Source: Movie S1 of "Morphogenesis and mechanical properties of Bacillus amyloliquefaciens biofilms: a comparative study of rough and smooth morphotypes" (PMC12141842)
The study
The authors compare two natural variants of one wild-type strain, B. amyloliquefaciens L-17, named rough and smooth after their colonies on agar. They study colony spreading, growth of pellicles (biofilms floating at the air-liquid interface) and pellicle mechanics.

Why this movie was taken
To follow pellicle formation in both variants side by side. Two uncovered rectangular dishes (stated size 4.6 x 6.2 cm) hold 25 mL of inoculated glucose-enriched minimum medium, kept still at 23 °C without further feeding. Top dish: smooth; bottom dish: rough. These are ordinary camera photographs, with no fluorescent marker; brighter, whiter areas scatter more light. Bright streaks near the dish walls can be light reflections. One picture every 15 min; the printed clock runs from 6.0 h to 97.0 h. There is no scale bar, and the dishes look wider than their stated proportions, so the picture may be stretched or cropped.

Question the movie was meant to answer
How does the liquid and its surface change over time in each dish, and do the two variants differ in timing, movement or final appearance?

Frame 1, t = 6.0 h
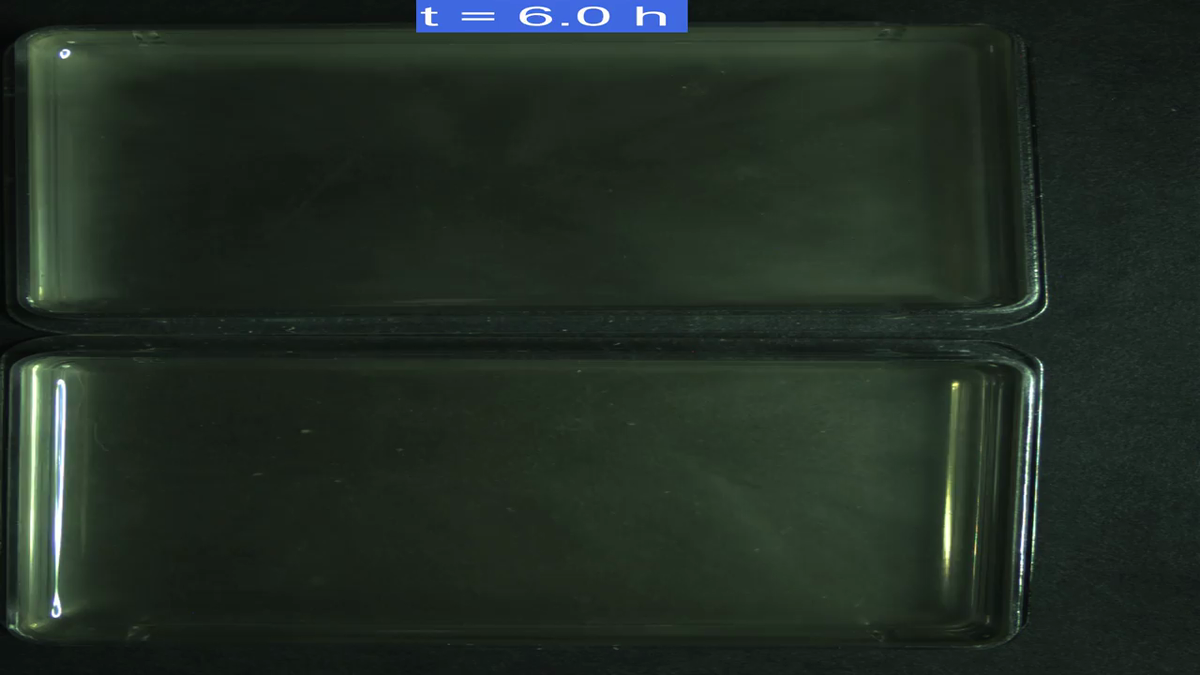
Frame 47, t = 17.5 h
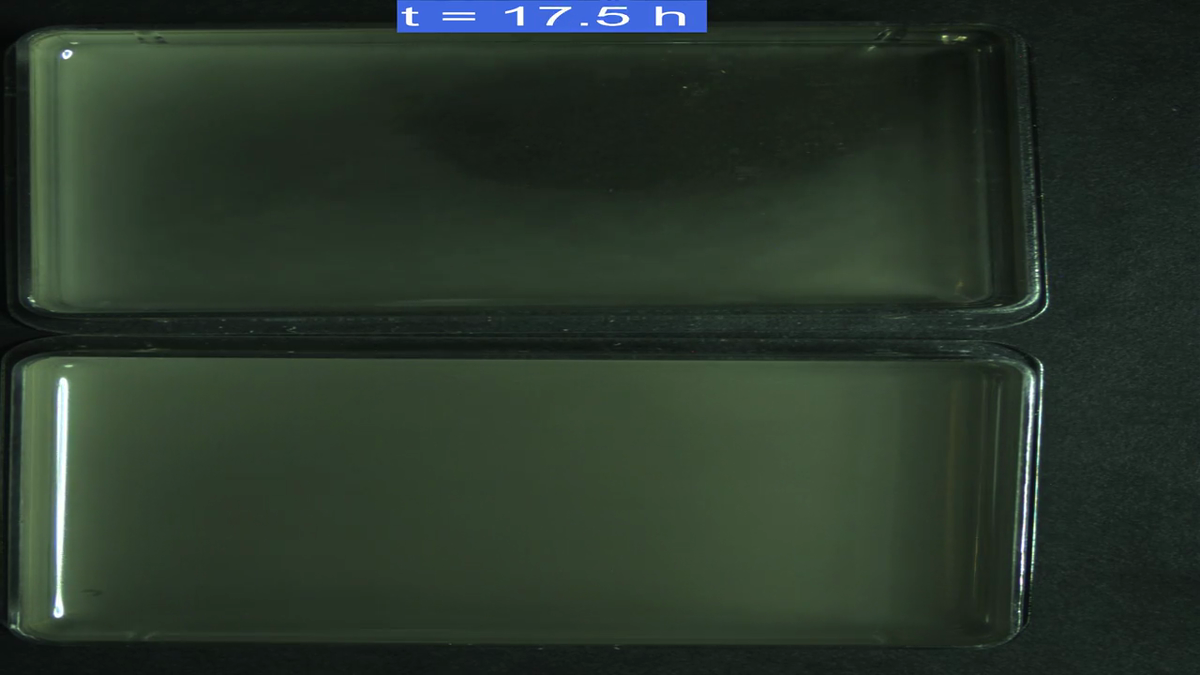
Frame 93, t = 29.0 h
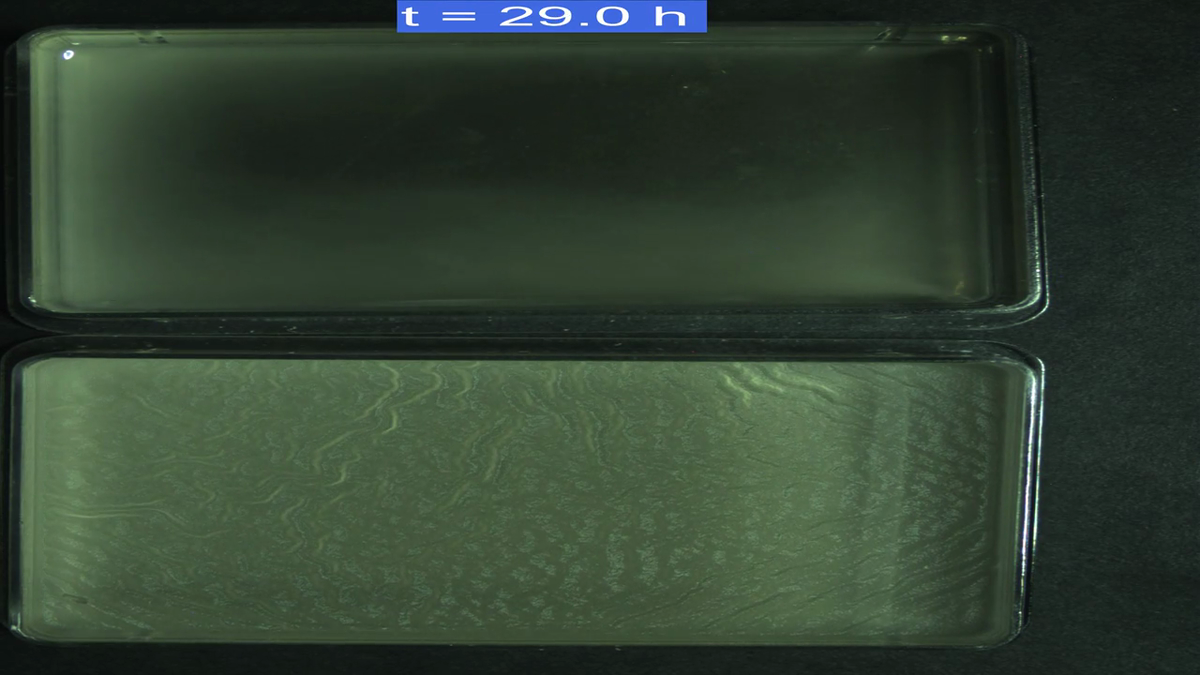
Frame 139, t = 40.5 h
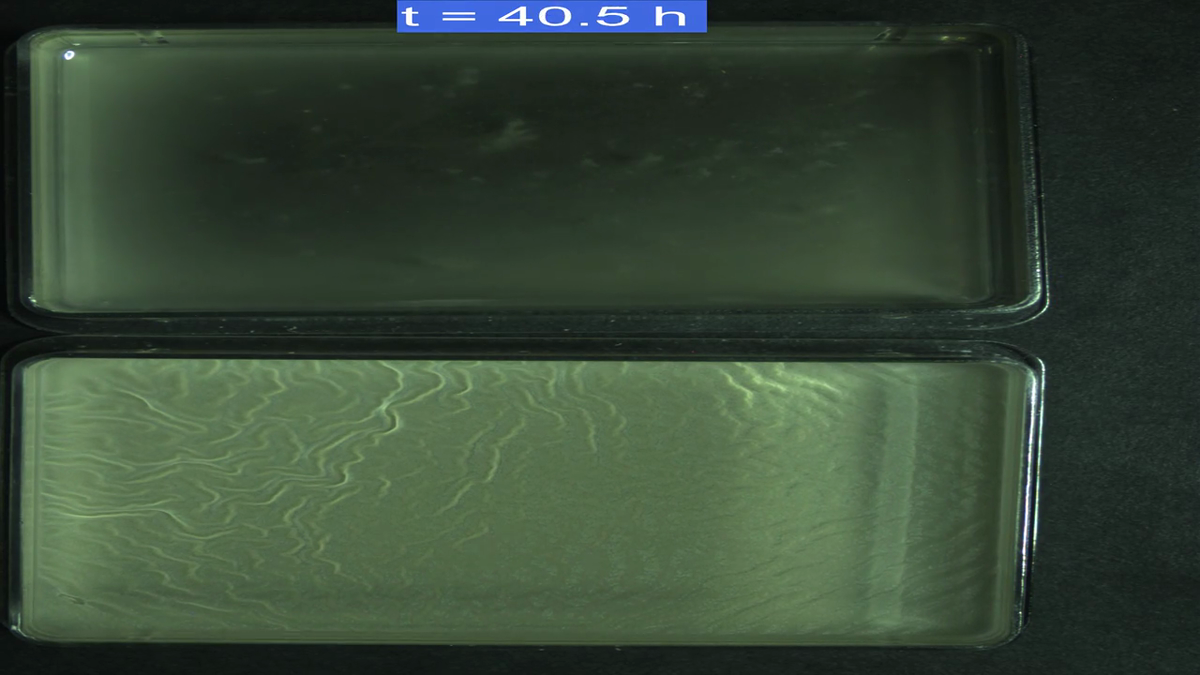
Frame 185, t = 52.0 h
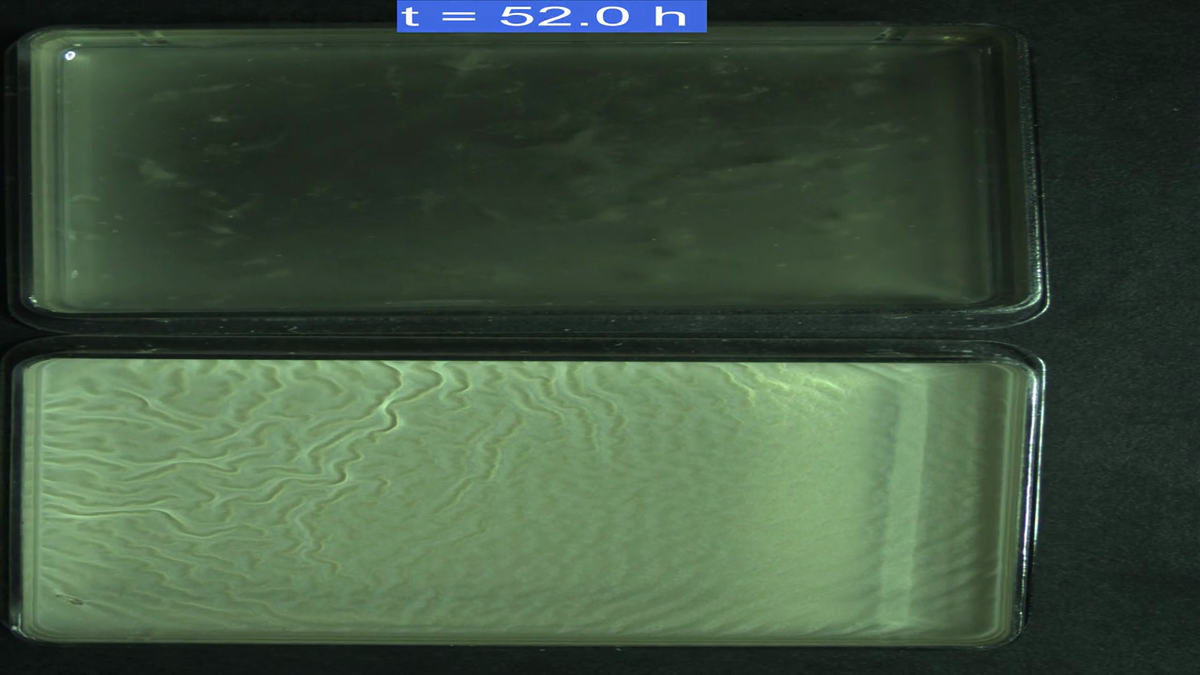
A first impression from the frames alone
Short-lived, dish-wide rows of glints mark the first rough buckling. Frames: fine relief is gathered within about 1 h (23.5-24 h) into evenly spaced curved rows that arc across the middle and converge toward the ends. Each row is itself made of small flecks, so two length scales coexist. By 26.8 h the rows have mostly broken up. Inference: the whole film crosses a compression threshold almost together, and the row directions may record the early stress field set by the walls. The rows largely disappear instead of growing into the final folds, which suggests that the sheet relaxes or redistributes compression within a few hours.

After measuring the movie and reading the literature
First wrinkles fade but stay in place
In the one dish filmed, the floating bacterial film wrinkles almost everywhere within about an hour near 24 hours, as the authors already report, and although these shiny rows seem to vanish, later relief at 58 hours still lies in nearly the same places.

Tests that would decide cause could not be run: there is one rough dish, one fixed camera and no height or stress measurement. What follows applies to that dish only.

The observation holds. The rough film is featureless until about 22 h. Flecks appear, then gather into rows that peak at 24.0 h. Across 40 sites the row signal reaches half height at 23.40 +/- 0.20 h, all within 0.8 h; flecks come about 20 min earlier, from the right and upper side. The smooth dish shows nothing then. The picture is squashed about threefold; restored, the rows are 2.35 mm apart, mostly parallel to the short walls, and bend round 4 of 4 corners. Wall-shaped stress is a sensible inference, not a measurement.

The claim that the rows largely disappear instead of growing into the final folds does not hold. They do lose brightness: contrast falls from 5-6% to about 1-1.5%. But I compared the 24 h map with later frames in 12 windows, each against 45 mirrored or rotated surrogates with equal freedom to shift. Register exceeds the null in 11/12 windows at 43 h and 12/12 at 58 h, against 2/12 before wrinkling. It strengthens from 43 to 58 h in 12/12. Of 75 row segments, 68 lie on a bright ridge at 58 h, against 28 for the rotated map. By 97 h only 7/12 windows hold.

Several measurements limit this. Without a shift the match looks lost by 68 h, and the needed shift grows rightward to 1 mm for unknown reasons. Colour first suggested that the rows fade because a glossy surface turns matt, but bluish light returns by 58-68 h. I therefore leave gloss loss and real flattening about equally likely as the main cause of fading.

The paper already reports granularity at 22 h, quasi-simultaneous regular wrinkles at 22-24 h, their 2.0 +/- 0.4 mm spacing, the compression threshold, the strengthening of some wrinkles and loss of others, and a later loss of compression (figures). The event and its explanation are the authors' own. Cholera pellicles show transient primary wrinkles and memory of cell patches. What remains new is small: the corner-bent map and counted positional register with later relief. Height profiling from 22 to 60 h, with a moved lamp and several dishes, would test it.

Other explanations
1. Glint selection by lamps with no real rows (about 5%). For: row light is lamp-coloured and the lamps probably favour rows parallel to the short walls. Against: stable positions, opposite bending in four corners, register with later relief. 2. Real relaxation or flattening as the main cause of fading (about 40%). For: contrast falls several-fold and the paper infers that thickening reduces compression. Against complete erasure: 11/12 windows stay in register at 43 h and 12/12 at 58 h. 3. Rows erased, then new wrinkles with the same wall-set spacing and direction (about 7%). Against: mirrored and rotated maps keep spacing and broad wall-set direction, yet 12/12 windows beat all 45 at 58 h. 4. Fixed dish-bottom or dirt pattern (under 2%): 2/12 windows before wrinkling, near chance. 5. Drift, saturation or splice (under 2%): wall glint moves 3 px in all, no saturation at frames 73-210.

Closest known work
Nearest: PMC12141842 (source, opened): same event, timing, spacing and explanation, and it already says some early wrinkles strengthen and others vanish. Left as new: corner-bent 2D map and counted positional register to 58-68 h. PMC8157956 (Qin 2021, V. cholerae pellicles, opened): primary wrinkles of about 0.6 mm are 'transient' and pass into curved secondary ridges; microcolony 'memory' is kept. Differs: other species, under oil, ridges transverse to primary wrinkles, memory of cell patches rather than wrinkle positions. PMC9561665 (passages read): same stages, matrix and quorum-sensing control. PMC9005697 (passages read): B. subtilis wrinkling increases with incubation, folds coexist with wrinkles. PMC6499031 (passages read): wrinkling at maturation, 49 h. PMC5520158 (passages read): theory of wrinkle domains on liquid. Trejo 2013 was not found by search and not opened; known only as cited in the source, so it may hold overlap.

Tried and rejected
Fourier tiles on the squashed picture gave peaks too coarse to use. Fleck angle relative to rows rejected as biased by the stretch. Zero-shift correlation went against my reading: 0.18 at 33 h, 0.13 at 68 h, -0.02 at 97 h; allowing x-shifts recovers the match, which is why the surrogates in a check were given the same freedom. Whole-centre correlation also falls to 0.20 by 97 h, with shifts at the 1 mm limit from 86 h. The colour test did not settle gloss loss. The cause of the rightward-growing shift (stretch, liquid level, shading of opposite flanks) was not separated.

